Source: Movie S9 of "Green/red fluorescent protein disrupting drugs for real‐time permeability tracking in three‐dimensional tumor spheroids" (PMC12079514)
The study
The authors grow 3D tumour spheroids from cells that make fluorescent proteins, add small-molecule cancer drugs, and use live automated microscopy to ask whether the fluorescence can serve as a readout of drug entry into the spheroid.

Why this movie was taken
It is one of three co-culture movies, each with a different drug (neratinib, afatinib, osimertinib). This one is osimertinib, a covalent EGFR inhibitor, at 0.03 mg/mL according to the matching figure. The spheroid combines SK-136 mouse liver cancer cells expressing the red protein tdTomato (red/orange) with 3T3 mouse fibroblasts expressing ZsGreen (green), seeded 2:1 and grown for about 96 h; the fibroblasts form the core, surrounded by the cancer cells. Single panel, widefield fluorescence. The caption lists GFP and brightfield channels, but the frames show red and green and no obvious brightfield. 17 frames, about 20 min apart on average, printed clock 0:00:00 to 5:29:12 (h:min:s). Scale bar 1000 µm.

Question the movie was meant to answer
Do the red and green signals change during incubation with osimertinib and, if so, when and where in the spheroid?

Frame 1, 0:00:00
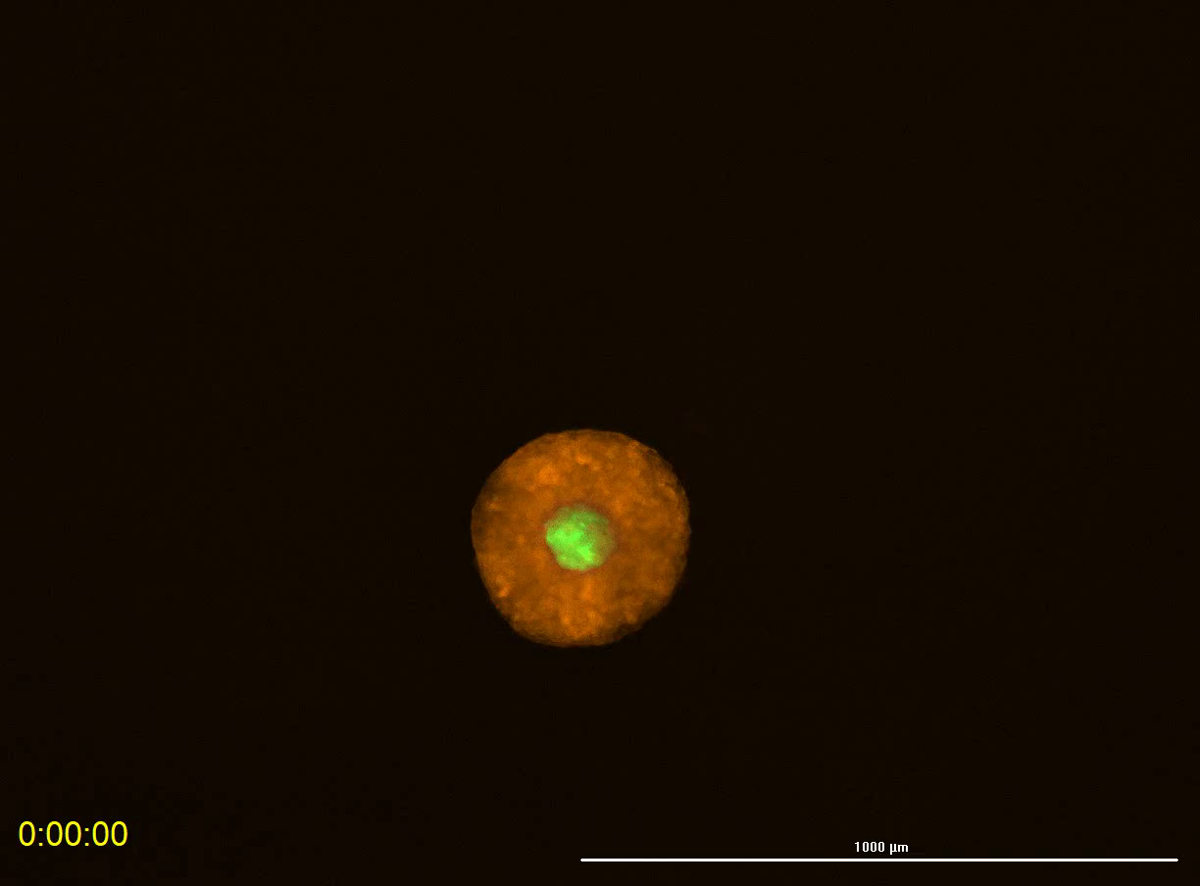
Two cell types have sorted into a compact microtissue: 3T3 fibroblasts expressing ZsGreen form a core about 115 µm across, inside a shell of SK-136 liver cancer cells expressing tdTomato, about 370 µm across overall. Such sorting generally reflects differences in adhesion and contractility, with the more cohesive, contractile population pulling together in the centre. The spheroid has no vessels, so oxygen, nutrients and drug must diffuse inward from the medium, and the cancer shell stands between osimertinib and the fibroblasts.

Osimertinib binds EGFR covalently, but 0.03 mg/mL is roughly 60 µM, far above the range in which it is selective, so general toxicity is likely. Both proteins are made by the cells, so a signal could fall because membranes rupture and protein leaks out, synthesis stops, or the protein is quenched; dimming would report drug entry only indirectly. If entry limits the response, the rim should change before the core.

At this starting point the spheroid looks intact: its edge is smooth, tdTomato is present throughout the shell with cell-scale mottling, and ZsGreen is confined to a sharply bounded core, brighter on one side. Widefield light overlaps depths, so a weaker signal need not mean unhealthy cells.

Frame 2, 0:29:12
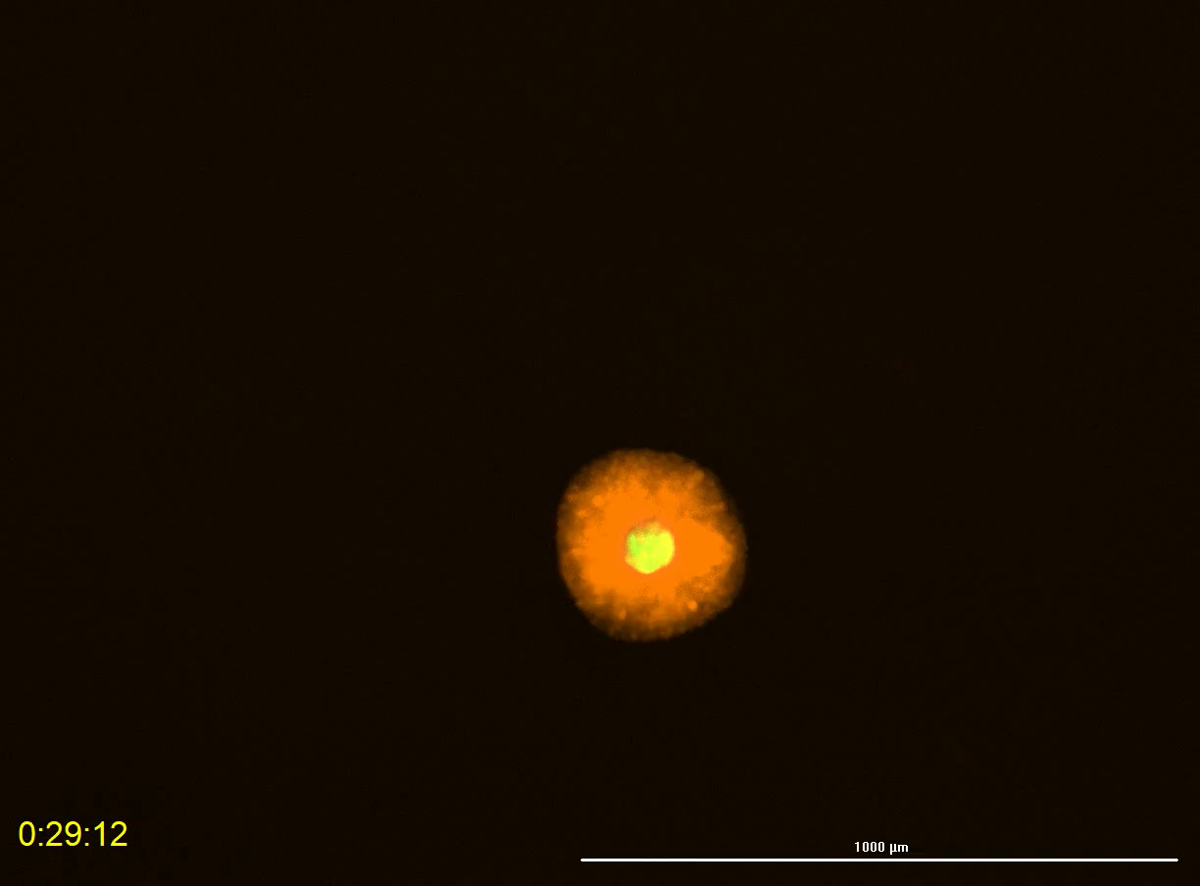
The spheroid looks narrower within half an hour of the first frame, too fast for growth or new fluorescent protein to explain. It goes from about 370 to 320 µm, and the fibroblast core from about 115 to 80 µm, proportionally more. A flattened spheroid rounding up or tilting after it was disturbed is a likely cause, because the neratinib and afatinib co-cultures also narrow (by about 5%) and brighten at this same clock time; the trigger is probably a shared handling or imaging step rather than osimertinib. Contraction by fibroblasts or loss of water from stressed cells could add to it.

tdTomato rises strongly in the inner shell, up to display saturation, while the outermost cells are now dimmer and their edge blurred. A rounder, thicker spheroid would stack more cells in the light path at the centre and fewer at the rim, so the dim rim need not mean early damage, although leakage where osimertinib arrives first would also dim it. An exposure or focus change is possible too. ZsGreen also brightens as the core narrows, and stays confined, so the fibroblasts show no sign of losing their reporter yet.

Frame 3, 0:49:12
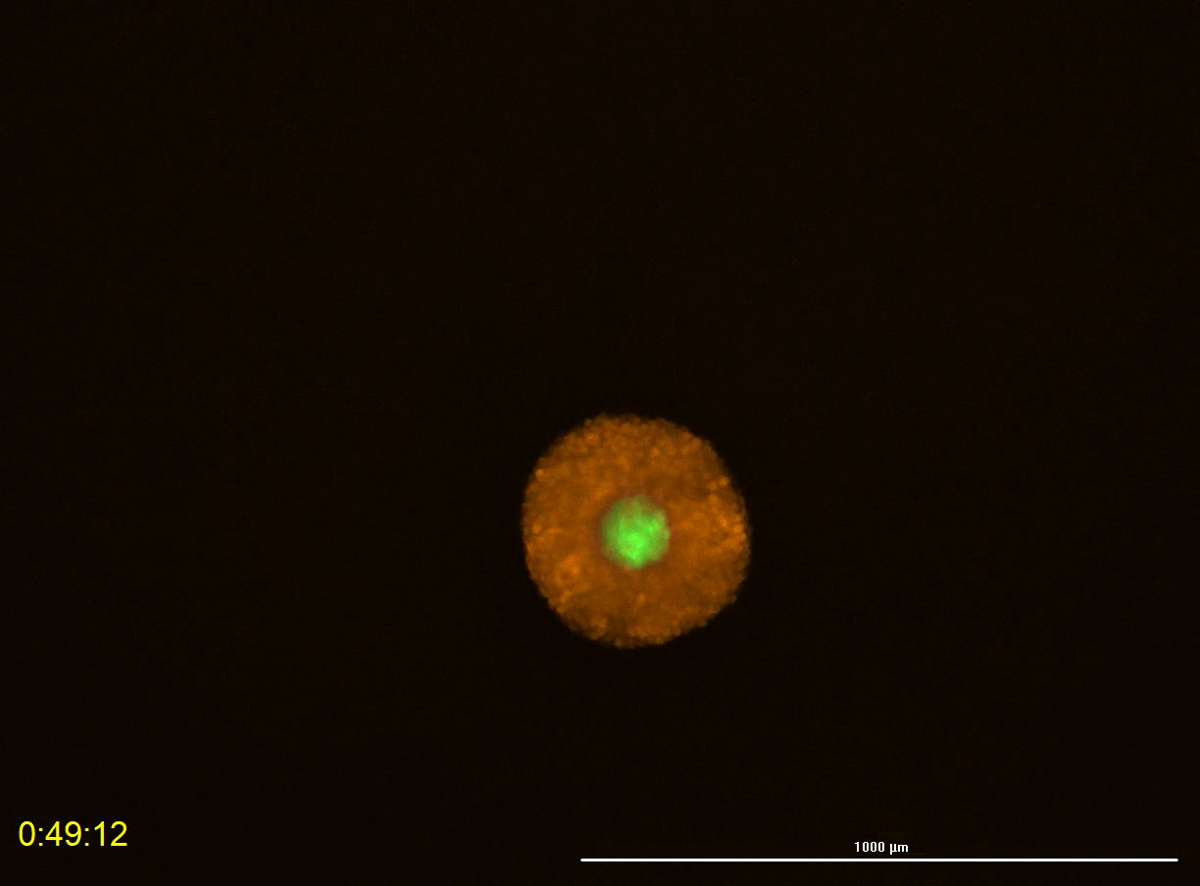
The spheroid is back near its starting size, about 380 µm across with a fibroblast core of about 115 µm, so the compaction in the previous note did not last. If the spheroid kept its shape, regaining these widths would need roughly 1.7 times the volume overall, and more in the core, within 20 minutes. A changed tilt or flattening, or a focus and exposure shift at 0:29:12, is likelier, though osmotic reswelling cannot be excluded.

tdTomato falls strongly in the inner shell, and the brightness becomes more even from core to edge. Reswelling would dilute the protein, but recovery from the earlier imaging or geometry change could also explain this. The outermost cancer cells are again distinct, bright and rounded, which weakens the idea that they had already leaked tdTomato. ZsGreen remains confined to the fibroblasts, with less overlapping tdTomato. No inward-moving loss of fluorescence, and so no clear osimertinib response, is established yet.

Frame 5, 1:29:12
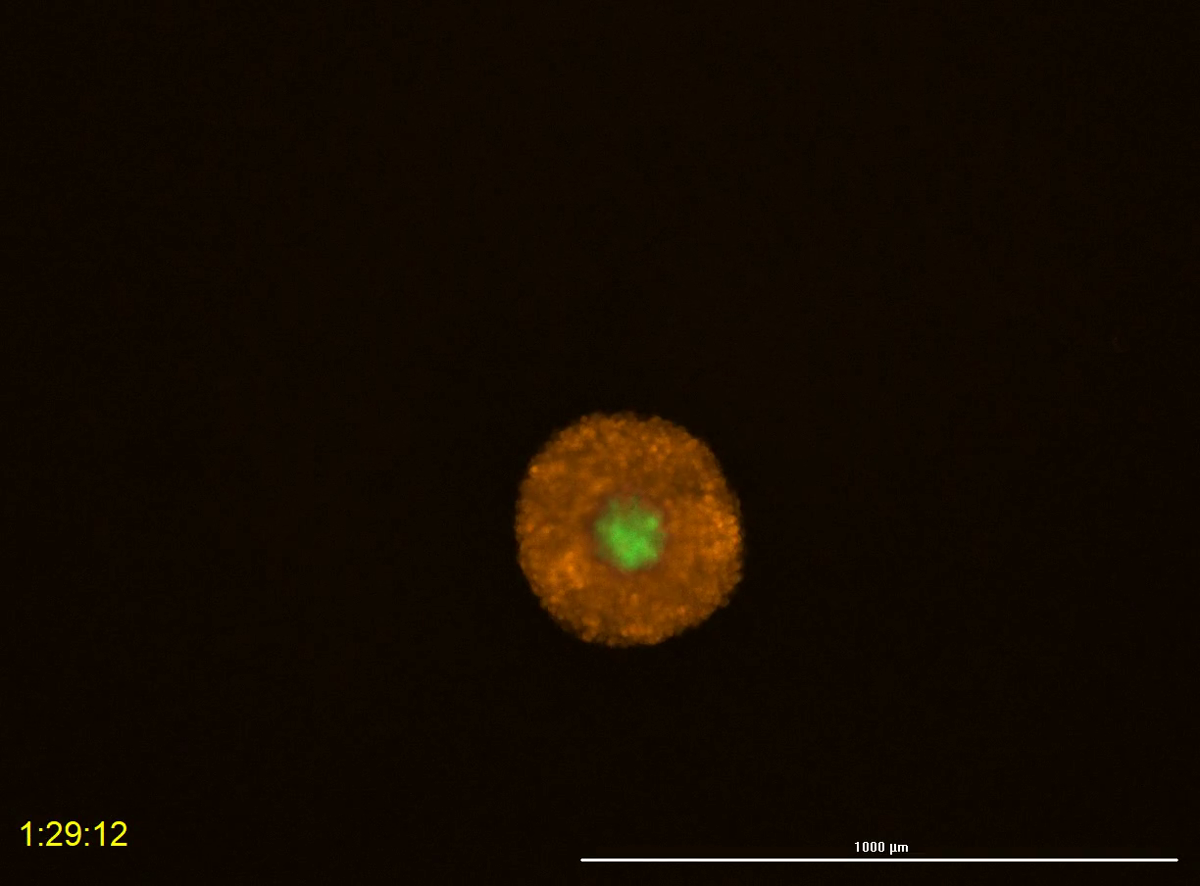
The fibroblast core is losing ZsGreen signal: it dims slightly over the first 20 minutes and by about a quarter over the next 20, while keeping its width of about 110 µm. Halted synthesis is unlikely to do this, because ZsGreen is long-lived, fading little over six hours even in cell lysate at 37 °C (PMC9384993). Leakage through damaged membranes or quenching could act this fast, and so could a focal plane shifting away from the core. Photobleaching is a poor fit, since ZsGreen holds steady over the same interval in the neratinib and afatinib co-cultures, which were imaged on the same schedule.

The cancer shell stays about 380 µm across, but its tdTomato becomes slightly patchier, with darker gaps between cells that remain bright. Some cells may be losing protein, or rounding and loosening from neighbours, though sharper focus on the surface would also increase the contrast.

The rim remains bright, so the signal loss does not follow a simple outside-in wave. If osimertinib is the cause, it has probably already crossed the shell, plausible for a small molecule within an hour, and the fibroblasts may be more sensitive. Continued dimming would strengthen that reading.

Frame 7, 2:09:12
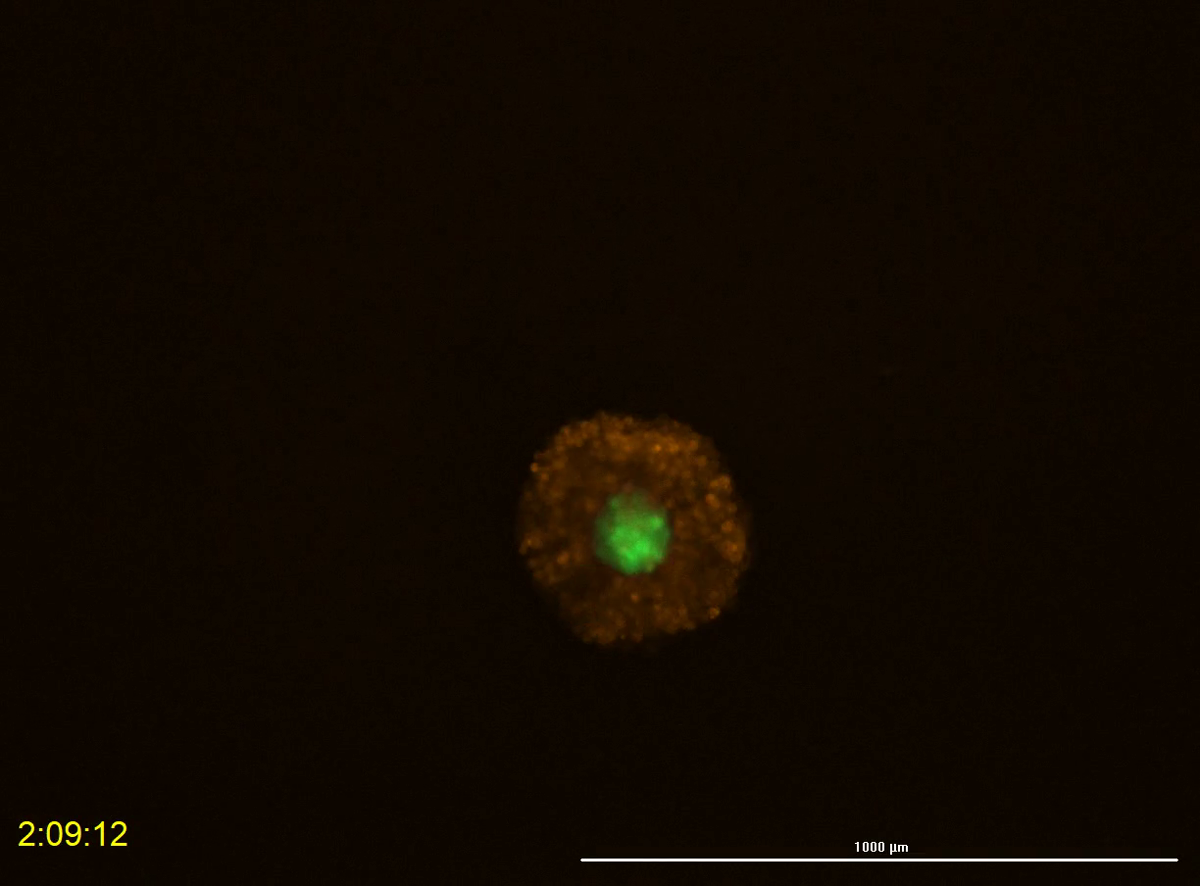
The cancer cells in the shell are now losing tdTomato quickly and unevenly. Dark patches first deepen along one flank, then over the next 20 minutes most of the shell dims to about a third of its 1:29:12 level, leaving scattered bright, rounded cells, many near the rim. Because neighbours differ so sharply, cells are probably failing one by one: a soluble protein escapes soon after a membrane ruptures, whereas halted synthesis would dim them slowly. Quenching inside intact cells remains possible. The rim keeps a somewhat larger share of its signal than the inner shell, the opposite of what a front entering from the medium would leave. The shell still measures about 385 µm, but its edge is dented and ragged, with faint cells outside the bright ones, suggesting loosening or emptied cells that remain in place.

The fibroblasts stop losing ZsGreen. The core's total signal holds roughly level and its size barely changes; a few of its brightest cells gain a little, but it stays well below its 0:49:12 level, and much of its new prominence comes from the fading shell around it. The earlier dip therefore did not continue, which weakens the idea that the fibroblasts are more sensitive; focus could explain both the dip and the small gain. Steady ZsGreen beside collapsing tdTomato also makes a shared exposure change unlikely. Toxicity now appears to affect the cancer cells first, though without a clean inward front.

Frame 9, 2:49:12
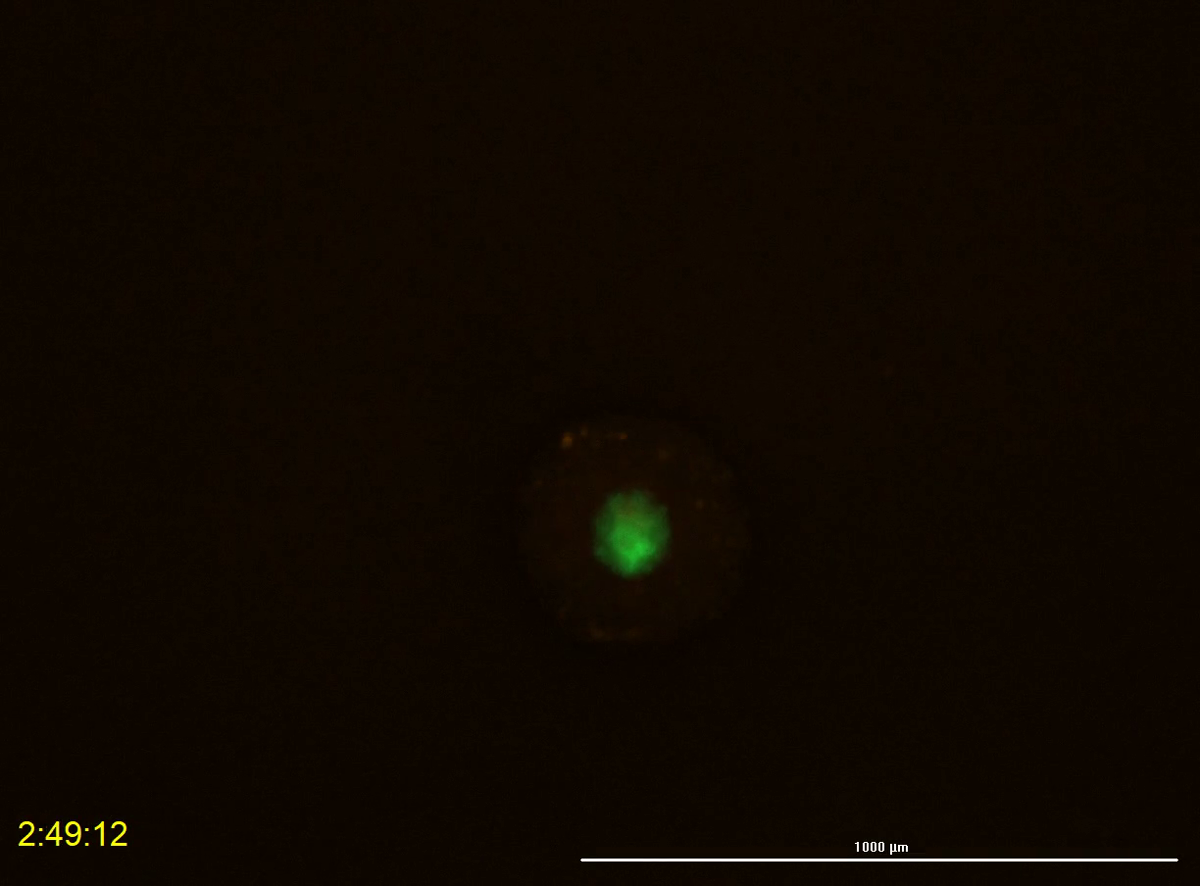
The cancer shell has almost completely lost tdTomato within 40 minutes, probably because membrane failure has spread to nearly all its cells. The loss is still cell by cell: at 2:29:12 scattered bright cells persist, mostly in one arc of the shell, and by now only a few specks at the rim remain. Since the last holdouts sit nearest the medium, drug arrival alone does not set the order; cells probably differ in tolerance, and inner ones may be more stressed. A faint disc of about 370 µm remains, so the emptied cells seem to stay in place rather than disperse. Quenching is not excluded.

The fibroblasts keep ZsGreen in a core about 125 by 140 µm, slightly dimmer and with less distinct cells, which could be early damage or focus. This contradicts the 1:29:12 suggestion that they are more sensitive. They may receive less drug or resist it better, but ZsGreen, a larger tetramer, may also leak more slowly, so retention does not prove viability.

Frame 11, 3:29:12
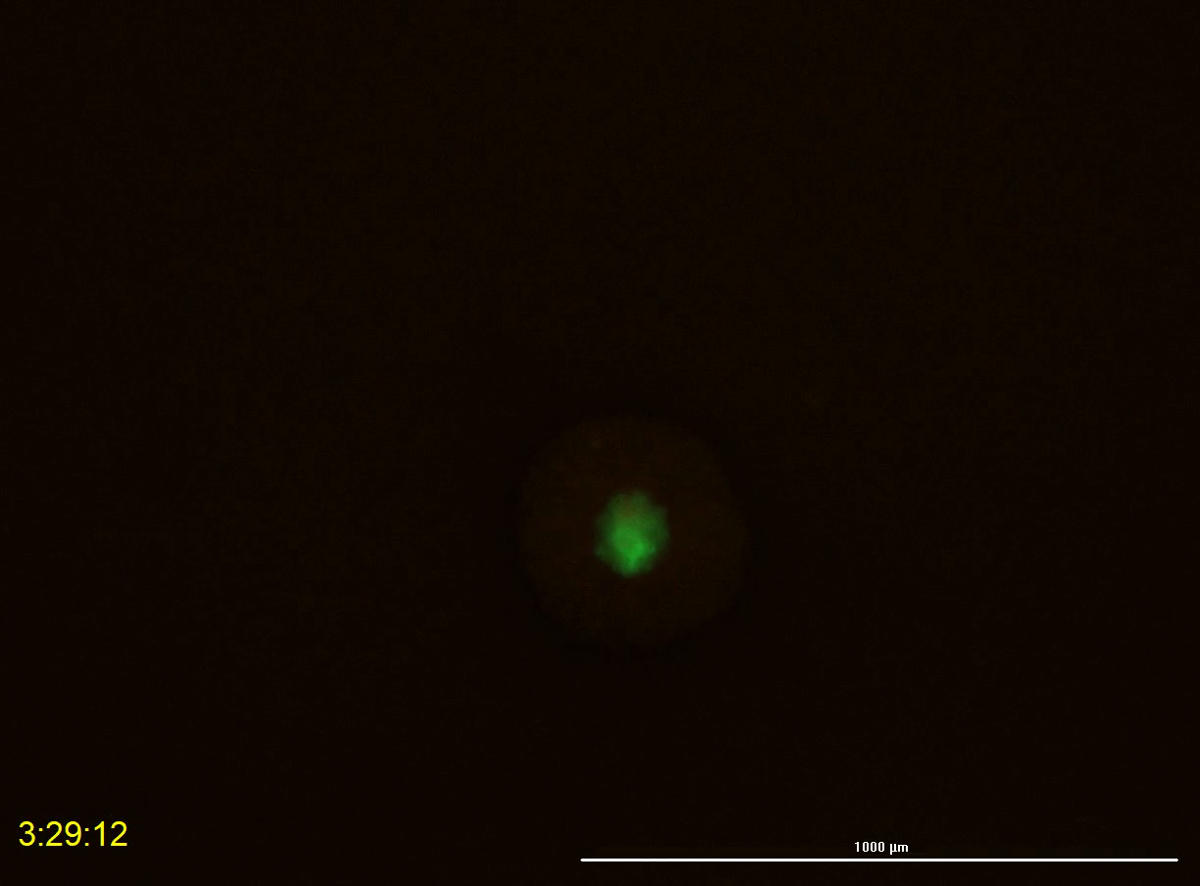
The last bright cancer cells at the rim have now failed too: the specks are essentially gone by 3:09:12, leaving a faint haze across the shell and one small tdTomato-like patch over one end of the fibroblast core. With no bright cell left in the shell, even its most tolerant cells have probably lost membrane integrity; the patch may be residual protein in or around inner cancer cells. The haze could be trapped or residual tdTomato, autofluorescence of dead cells, or scattered light. The shell keeps its width, close to 380 µm, so the emptied cells probably still hold together through their junctions and matrix.

The fibroblasts are losing ZsGreen slowly, fading modestly in each step, while the core stays near 120 by 140 µm and its outline becomes more lobed. Gradual dimming without a bright halo outside the core fits slow leakage or quenching, or a small focus change. Photobleaching alone is unlikely, because ZsGreen holds steady over this interval in the neratinib co-culture imaged on the same schedule. The slow fade contrasts with the abrupt cell-by-cell loss in the shell, so the fibroblasts are either better protected or holding their reporter longer.

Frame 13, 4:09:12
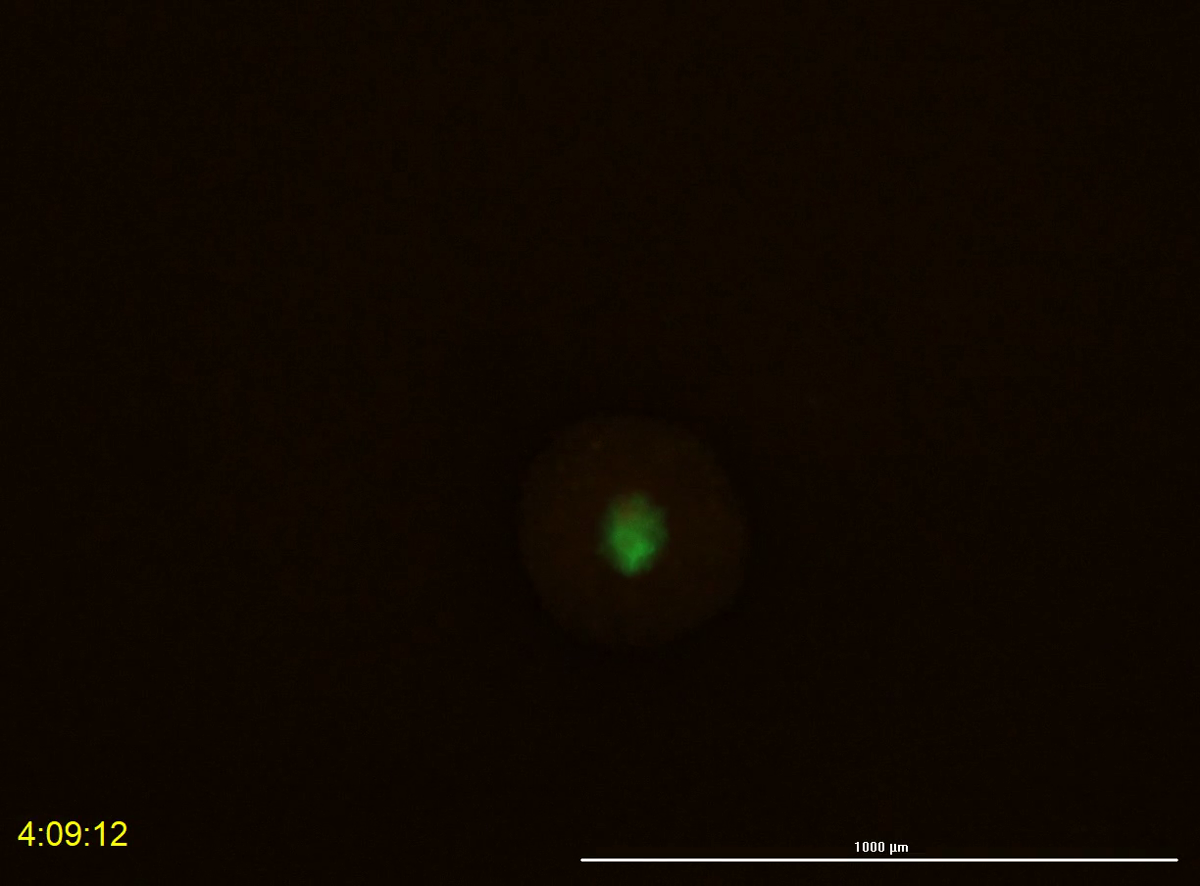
The fibroblast core keeps losing ZsGreen slowly, and the loss is most visible at its margins. Over 40 minutes one flank fades more than the rest and the visible width shrinks from about 120 to 110 µm, while its length stays near 140 µm and one end remains brightest. Fibroblasts bordering the dead shell may be failing first, as expected if osimertinib or toxic products of dying cancer cells reach them from outside. However, the core's outline at half its own peak brightness hardly changes, which is what nearly uniform leakage or quenching would leave, so this is not yet an inward front. Contraction of the core is possible too, but packing the same protein more tightly should brighten it, and it does not brighten.

The dead cancer shell still spans about 380 µm, so it has neither dispersed nor collapsed, but its faint haze in the tdTomato channel is now rising, by about a third over this interval. Leakage or bleaching of leftover tdTomato would make it fall, and fading ZsGreen cannot feed it by overlap. Autofluorescence building up in dying cells, or fluorescence from drug or its products held in them, is possible, but nothing here identifies the source. No distinct ZsGreen halo surrounds the core, so any leaked protein must be too dilute to see. The persisting signal shows that the fibroblasts retain reporter, not that they are alive.

